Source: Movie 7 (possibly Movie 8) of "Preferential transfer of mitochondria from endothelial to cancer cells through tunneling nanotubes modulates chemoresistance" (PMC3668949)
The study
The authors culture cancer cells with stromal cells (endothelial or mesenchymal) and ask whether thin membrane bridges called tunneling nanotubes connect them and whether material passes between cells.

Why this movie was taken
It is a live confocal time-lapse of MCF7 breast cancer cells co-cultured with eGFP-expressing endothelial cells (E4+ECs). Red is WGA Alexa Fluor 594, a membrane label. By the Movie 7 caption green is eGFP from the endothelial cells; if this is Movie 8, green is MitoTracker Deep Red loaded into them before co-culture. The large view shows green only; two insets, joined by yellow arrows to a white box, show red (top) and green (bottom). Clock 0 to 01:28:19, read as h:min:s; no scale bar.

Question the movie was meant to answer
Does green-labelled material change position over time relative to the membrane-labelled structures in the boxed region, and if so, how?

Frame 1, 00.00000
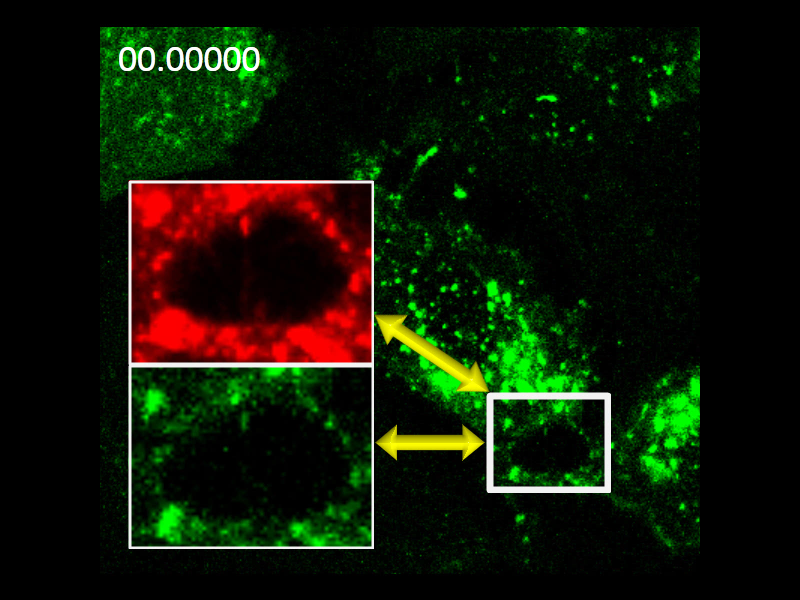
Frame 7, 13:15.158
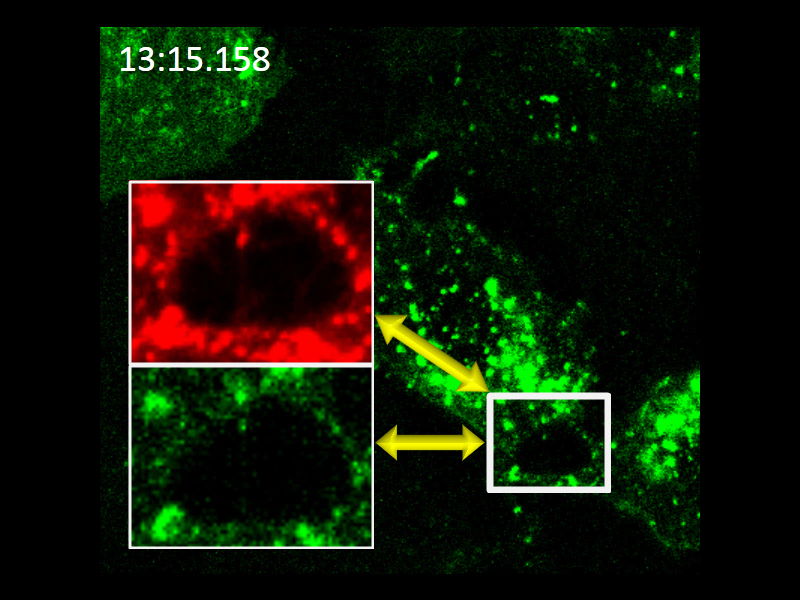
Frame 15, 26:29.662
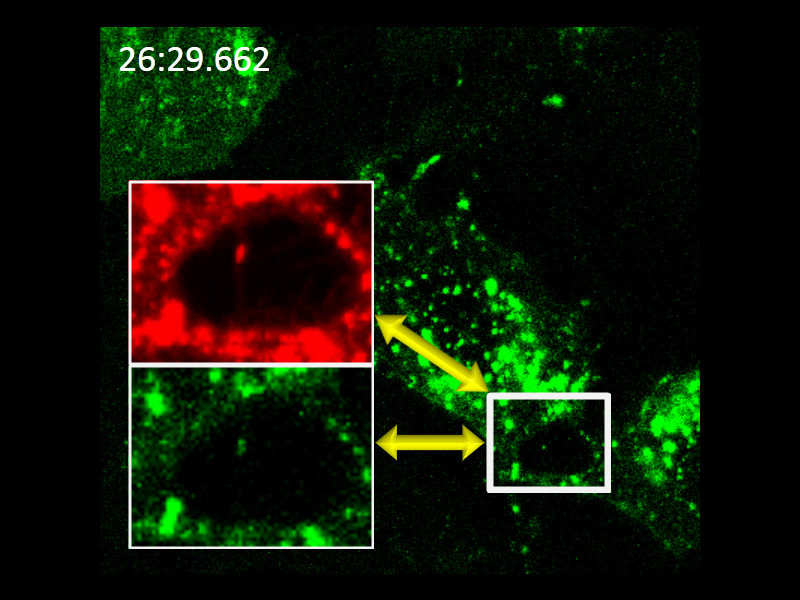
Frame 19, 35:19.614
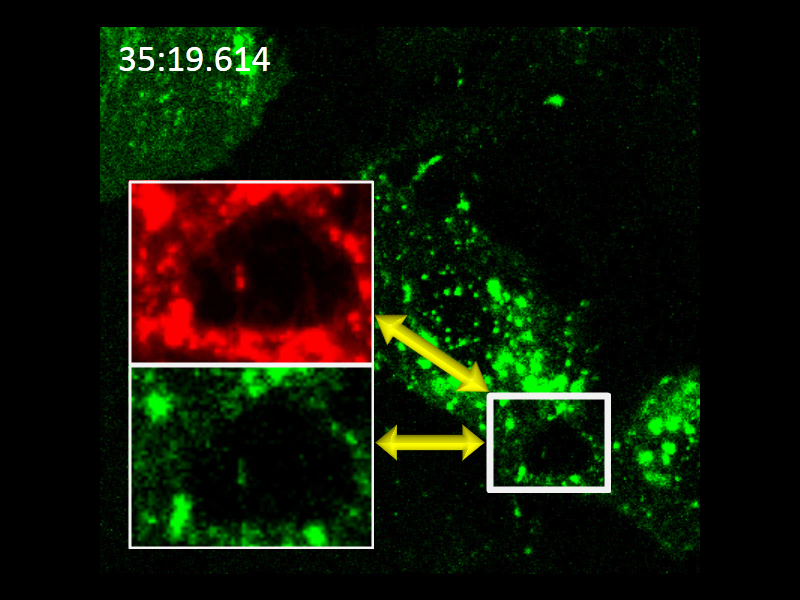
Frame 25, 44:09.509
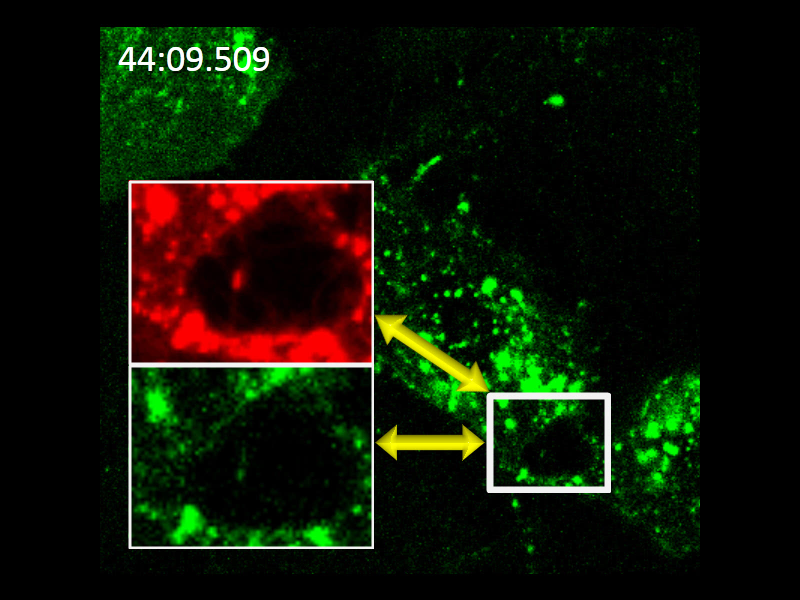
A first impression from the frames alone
Very slow one-way travel of a WGA-rich body along a strand that crosses a probable nucleus. Frames: the WGA-rich body leaves one rim, passes midway at about 35-53 min and nears the opposite rim by 1:19. It stays on one line, and no clear full reversal of the leading body is seen. Known: vesicle motors on free tracks are much faster, and a vesicle above a nucleus usually diffuses or switches direction. Inference: if the oval is a nucleus, this may be a slow transnuclear route, such as a vesicle in a surface groove, on a dorsal actin cable, or carried by membrane or actin flow. If the oval is a gap, it would be nanotube traffic. Both readings are worth pursuing because the steady direction and low speed do not fit ordinary fast transport. Sampling every few minutes could hide fast back-and-forth moves.

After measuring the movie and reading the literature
Slow body crossing a cell bridge, already published
In one recorded event, a membrane-labelled speck creeps along a thin thread across a gap between cell margins for about 80 minutes; the paper already shows this event in its Figure 4B as material moving through a tunneling nanotube, and nothing supports a route across a nucleus.

The decisive tests for a nuclear route (DNA dye, z-stack, fast imaging, filament inhibitors) are absent from the material I had, and what can be checked speaks against it.

The motion itself is real: one WGA-bright body crosses the dark oval along one line. In the red inset it goes from y 38 to y 141 px in 84 min, with 15 of 19 steps forward, 3 zero and one backward step of 3 px; sideways spread is 2 px. The cells do move, by up to 8 px in y and 9 px in x at landmarks, and the lower rim recedes 13-17 px, but this is too little to account for it. Travel is one-way at 4.4-min sampling but not steady: about 2 px/min until 31 min, no net advance until 44 min, then 1.1 px/min.

During the pause the body becomes double. The trailing peak wanders between y 83 and 96, then holds at 91 from about 66 min while the leader goes on. That argues against towing of the whole strand, unless the fragment lies on a second, parallel strand. It was seen once.

The oval is more likely a gap, about 85%. The wide WGA view, which the movie does not show but the paper prints as Figure 4B, places it below the main cell body, closed by a thin labelled band, with the strand spanning it. Green in the oval equals cell-free background. Faint lines in the oval and a continuous margin around it leave open a thin sheet, or a bridge within one cell.

The finding is in the source paper. Figure 4B uses the same clock times and arrows the same body from rim to rim, as MitoTracker-stained material in a nanotube. The movie matches the file captioned Movie 8 in the frames compared, although the stated 2 h exceeds the 88 min shown. The first reader's alternative, nanotube traffic, is what the authors report.

A comparable slow approach occurs in 1 of 3 independent movies, S6, where the authors also mark it; it is not monotonic. The other two were only viewed.

The authors' label needs caution. The body's green/red ratio (median 0.32) lies within ordinary cell puncta (0.27), and the channels correlate at 0.58-0.77. Bleed-through or a WGA-filled endosome is as plausible as a mitochondrion; this measurement cannot decide.

One-way mitochondrial transfer and cargo bulges in nanotubes are known. Only the pause with a remnant was not found reported, and its cause is untested.

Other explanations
1. Route over or through a nucleus: about 7%. For: smooth oval, no DNA dye. Against: Fig 4B context and background-level signal.
2. Strand or cell margin dragging a fixed marker: about 10%. For: the lower rim recedes 13-17 px. Against: 103 px travel, late fixed remnant, stable line. A second parallel strand carrying the remnant is not excluded.
3. Membrane bulge sliding by tension or flow rather than enclosed cargo: about 45%, compatible with the best explanation. Bulges at enclosed cargo are described for nanotubes.
4. Fast two-way hops averaging to slow drift: not excluded at 4.4 min sampling.
5. Drift, display or repeated-frame artefact: under 5%.
6. Green at the body is red bleed-through or a WGA-labelled endosome, not a mitochondrion: about 50%. Body green/red median 0.32 (range 0.04-0.59) lies within ordinary cell puncta (252 puncta, median 0.27, 5-95% 0.09-0.49); red-green correlation 0.58-0.77. The test cannot separate bleed-through from real co-labelling.
Numbers are judgements, and rivals 3, 4 and 6 overlap with the best explanation.

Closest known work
Nearest: PMC3668949 (source; passages and Figs 3, 4 opened): same recording, body and path, read as TnT transfer. Left over: the pause and remnant, 1 event, not mentioned in the passages read.
PMC5362504 (passages opened): one-way mitochondrial transfer through TNTs in bladder cancer cells, lost with latrunculin B; direction judged by flow cytometry, not by tracking a body.
PMC4476149 (passage opened): lipid droplets move both ways in endothelial TNTs, by motors or possibly streaming; other cargo and direction.
PMC6334941 (passages opened): theory of solid bodies in membrane tubes, high drag, bulges at cargo; no cell movie.
PMC8141658 (passage opened): review; myosin-based docking slows mitochondria, myosin XIX moves them in TNTs.
No published nanotube speed was found in the passages opened, so this speed is not ranked against others.

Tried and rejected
Repeated frames: three exact copies and 2-4 frames per clock step, so only distinct steps were tracked. Drift: present but too small. S9 as an independent repeat: rejected, identical in the frames compared. Kymograph of S6: its bright bands are the authors' white arrow, so it was discarded and replaced by ridge peaks with the arrow masked. Green/red ratio as proof of mitochondria: inconclusive; the best red-green offset changes from 11 to 14 px over the movie, so late ratios (down to 0.04) may be lowered by the fixed offset used. Micrometre speed: dropped, no scale bar. Literature search for a comparable slow speed: no number found in the passages opened.

